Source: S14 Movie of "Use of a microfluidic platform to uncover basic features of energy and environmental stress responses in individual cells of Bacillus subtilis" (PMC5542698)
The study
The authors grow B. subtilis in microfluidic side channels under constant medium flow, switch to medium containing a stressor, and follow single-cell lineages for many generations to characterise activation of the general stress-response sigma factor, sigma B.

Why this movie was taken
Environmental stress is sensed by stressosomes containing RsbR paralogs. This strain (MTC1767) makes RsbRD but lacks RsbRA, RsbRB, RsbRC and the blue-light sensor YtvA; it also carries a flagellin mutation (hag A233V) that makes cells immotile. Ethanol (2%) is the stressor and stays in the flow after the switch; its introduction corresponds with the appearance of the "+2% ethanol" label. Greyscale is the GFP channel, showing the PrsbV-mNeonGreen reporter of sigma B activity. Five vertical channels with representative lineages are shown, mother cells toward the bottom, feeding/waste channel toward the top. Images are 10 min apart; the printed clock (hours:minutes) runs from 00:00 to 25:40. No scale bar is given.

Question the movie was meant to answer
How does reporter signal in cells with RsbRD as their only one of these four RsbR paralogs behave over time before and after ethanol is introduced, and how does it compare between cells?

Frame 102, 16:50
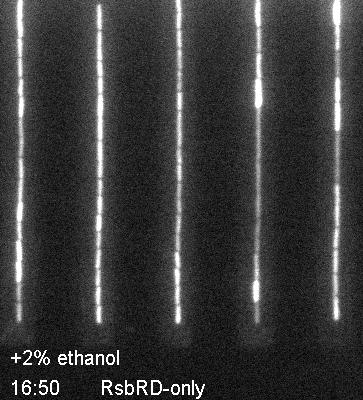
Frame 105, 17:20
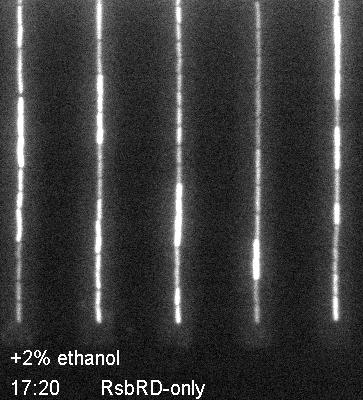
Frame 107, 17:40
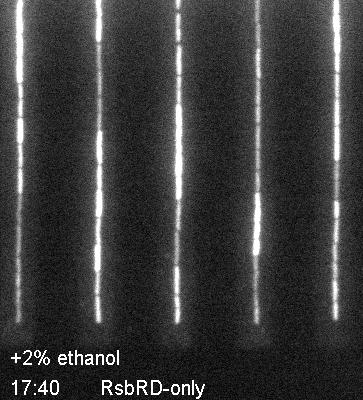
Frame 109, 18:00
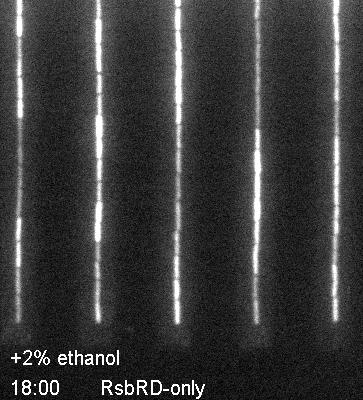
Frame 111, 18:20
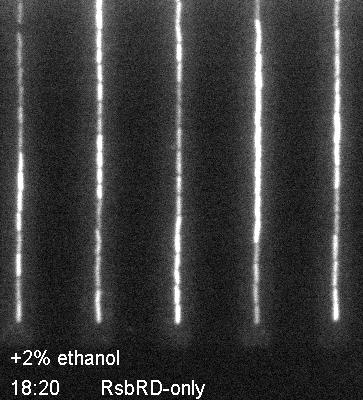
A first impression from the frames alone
An active state passes through more than one generation with a sharp, non-spreading boundary, yet quiet relatives can join later. At 16:50 a short flare sits within a dim lineage. By 17:20 and 17:40 both flare and dim end lineage have lengthened at similar rates, but only the flare stays bright. Its edge moves outward only as growth carries it. By 18:00-18:20 part of the dim lineage switches on and merges with it, while the end cells stay dim. Similar growth rules out dilution as the cause of contrast. Inference: inherited sigma B and RsbV give a short-lived heritable ON state, with stochastic entry and exit.

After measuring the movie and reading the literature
Bright bacterial family mostly carries leftover fluorescent protein
In one channel of ethanol-stressed bacteria, a bright family that seemed to stay switched on for generations made most of its excess fluorescent protein in about half an hour and then largely diluted it, while among close relatives in the neighbouring dim family one branch switched on and the other did not.

The pattern is real, in one channel. A bright cell appears in a dim family around 16:50 and becomes a bright run whose edges move as growth carries them. Flare and dim closed-end cells both double in about 32-34 minutes. Around 17:50-18:00 the upper branch of the closed-end family brightens and joins the flare; its relatives at the closed end stay dim.

Its steadiness is mostly clipping: 86-100% of the flare is at the display ceiling. Unsaturated flanks put the level at 383 at 17:10 and 260 at 18:00, with the same shape in raw flank pixels. Excess reporter per length falls to 0.57 of its peak while the flare grows 2.8-fold; dilution alone predicts 0.36. Most excess was therefore made in 30-40 minutes, with weaker production afterwards. Equal growth does not exclude inheritance of old protein.

Do relatives share activity or only protein? True sister tracking was not possible in this GFP-only movie, and feedback is untested. By position, dilution-corrected activity at the closed end loses correlation within 30-40 minutes. Between the end cell and positions 50 pixels away, reporter level correlates at 0.35 but activity at 0.00. Simulated cells that redraw activity at division come close; activity memory of one to two generations predicts higher values.

A pulse count is less favourable to me. After ethanol, 8 of 9 closed-end pulses in five channels last longer than one doubling, and 1 of 9 longer than two. The redraw model gives 54% and none; a one-generation memory gives 73% and 15%. Relatives at 50 pixels are active in 2 of 9 pulses, near chance, but nine pulses cannot separate the models. Before ethanol relatives were co-active in 2 of 6 and 3 of 6, above chance, and one clone kept producing while it lengthened about fivefold, although it grew faster than the published cycle and may include joiners. A memory of up to about one generation remains open; a longer one is not needed.

Growth-carried streaks are visible in 5 of 5 other movies opened, weakest without RsbU.

The paper already reports repeated stochastic peaks for this strain and peaks longer than one cell cycle; S4, S6, S7 and S8 show averages, cycle length and spread, not relatives. Nearest follow-up: long activity never seen in single cells; a model paper: pulses rarely exceed an hour.

Verdict: observation confirmed. Divergence of close relatives fits stochastic entry. A lasting heritable ON state is not shown. Mostly an ordinary pulse seen through a stable reporter.

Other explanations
A. Heritable ON state as the first reader meant (activity memory clearly over one generation): about 15%. For: 8 of 9 pulses outlast a doubling; pre-ethanol channel 4 clone, excess total ~5,700 (frame 40, 25 px) to ~18,300 (frame 45, 127 px), then plateau 19,900 and 19,500 (frames 46-47). Caveats: that bright run lengthened faster (doubling ~21 min) than the paper's ~30 min cycle for RsbRD before ethanol, so it may include neighbours that joined; it was also heavily clipped through frame 44. Against: correlations in checks.
A2. Short inherited activity memory, about 0.3-1 generation: about 25%. Fits pulse widths better and correlations nearly as well.
B. Purely passive inheritance, no later production: below 5% for this flare; excess total rises ~1.6-fold after frame 104, though halo could inflate this.
C. Different growth: below 5%. Equal growth excludes differential dilution only, not an earlier inherited pulse.
D. Display or focus artefact: below 5% for the pattern, since flare and dim run share frames. Clipping does explain the steady look.
E. Cell-to-cell signal or local gradient: below 5%, inferred from the sharp edge moving with cells.

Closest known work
Nearest: PMC5542698 (opened; source). Same strain, reporter, movie; peaks outlasting one cell cycle already stated. Left as new: dilution-corrected activity and comparison with relatives, from 5 channels.
PMC9765535 (opened, passages): same single-RsbR strains; stochastic repeated RsbRD responses; says long durations of sigma-B activity were never observed in single cells. No relatives analysis in passages read.
PMC10431680 (opened, passages): sigma-B pulse durations rarely exceed 1 h; pulse initiation attributed to transcriptional noise.
PMC10900884 (opened, passages): sigma-B profiles and fitness, lineage traces.
PMC8287880 (opened, passages): sigma-V; YFP decays at about the cell cycle after shut-off, and autoregulatory memory; different sigma factor.
PMC7031267 (opened; matches only in references): sigma-B pulsing in biofilms.
PMC10359894 (search opening only): mar operon memory in lineages.

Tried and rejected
Flare core intensity: clipped. Free core-wing fit poor (r 0.49); ratio of means used instead, which drifts 3.3-3.85 with brightness. GFP-gap segmentation too noisy (median spacing 20-21 px), so distance from the closed end replaces counted divisions. First conversion of distance to generations since split overstated separation; replaced by simulation. Bootstrap recentres upward from short-block detrending, not used as confidence limits. My earlier wording 'one generation or shorter' as a general rule is withdrawn after checks. Pre-ethanol fitted doubling (22 min) disagrees with the paper's ~30 min; with 30 min, 5 of 6 pre-ethanol pulses still exceed one doubling but only 1 clearly exceeds two. The simulation gives 14.8 pulses per movie (redraw) against 9 observed, so it is not a close fit. Wild type, delta-rsbU and RsbRC correlations limited by noise or clipping.

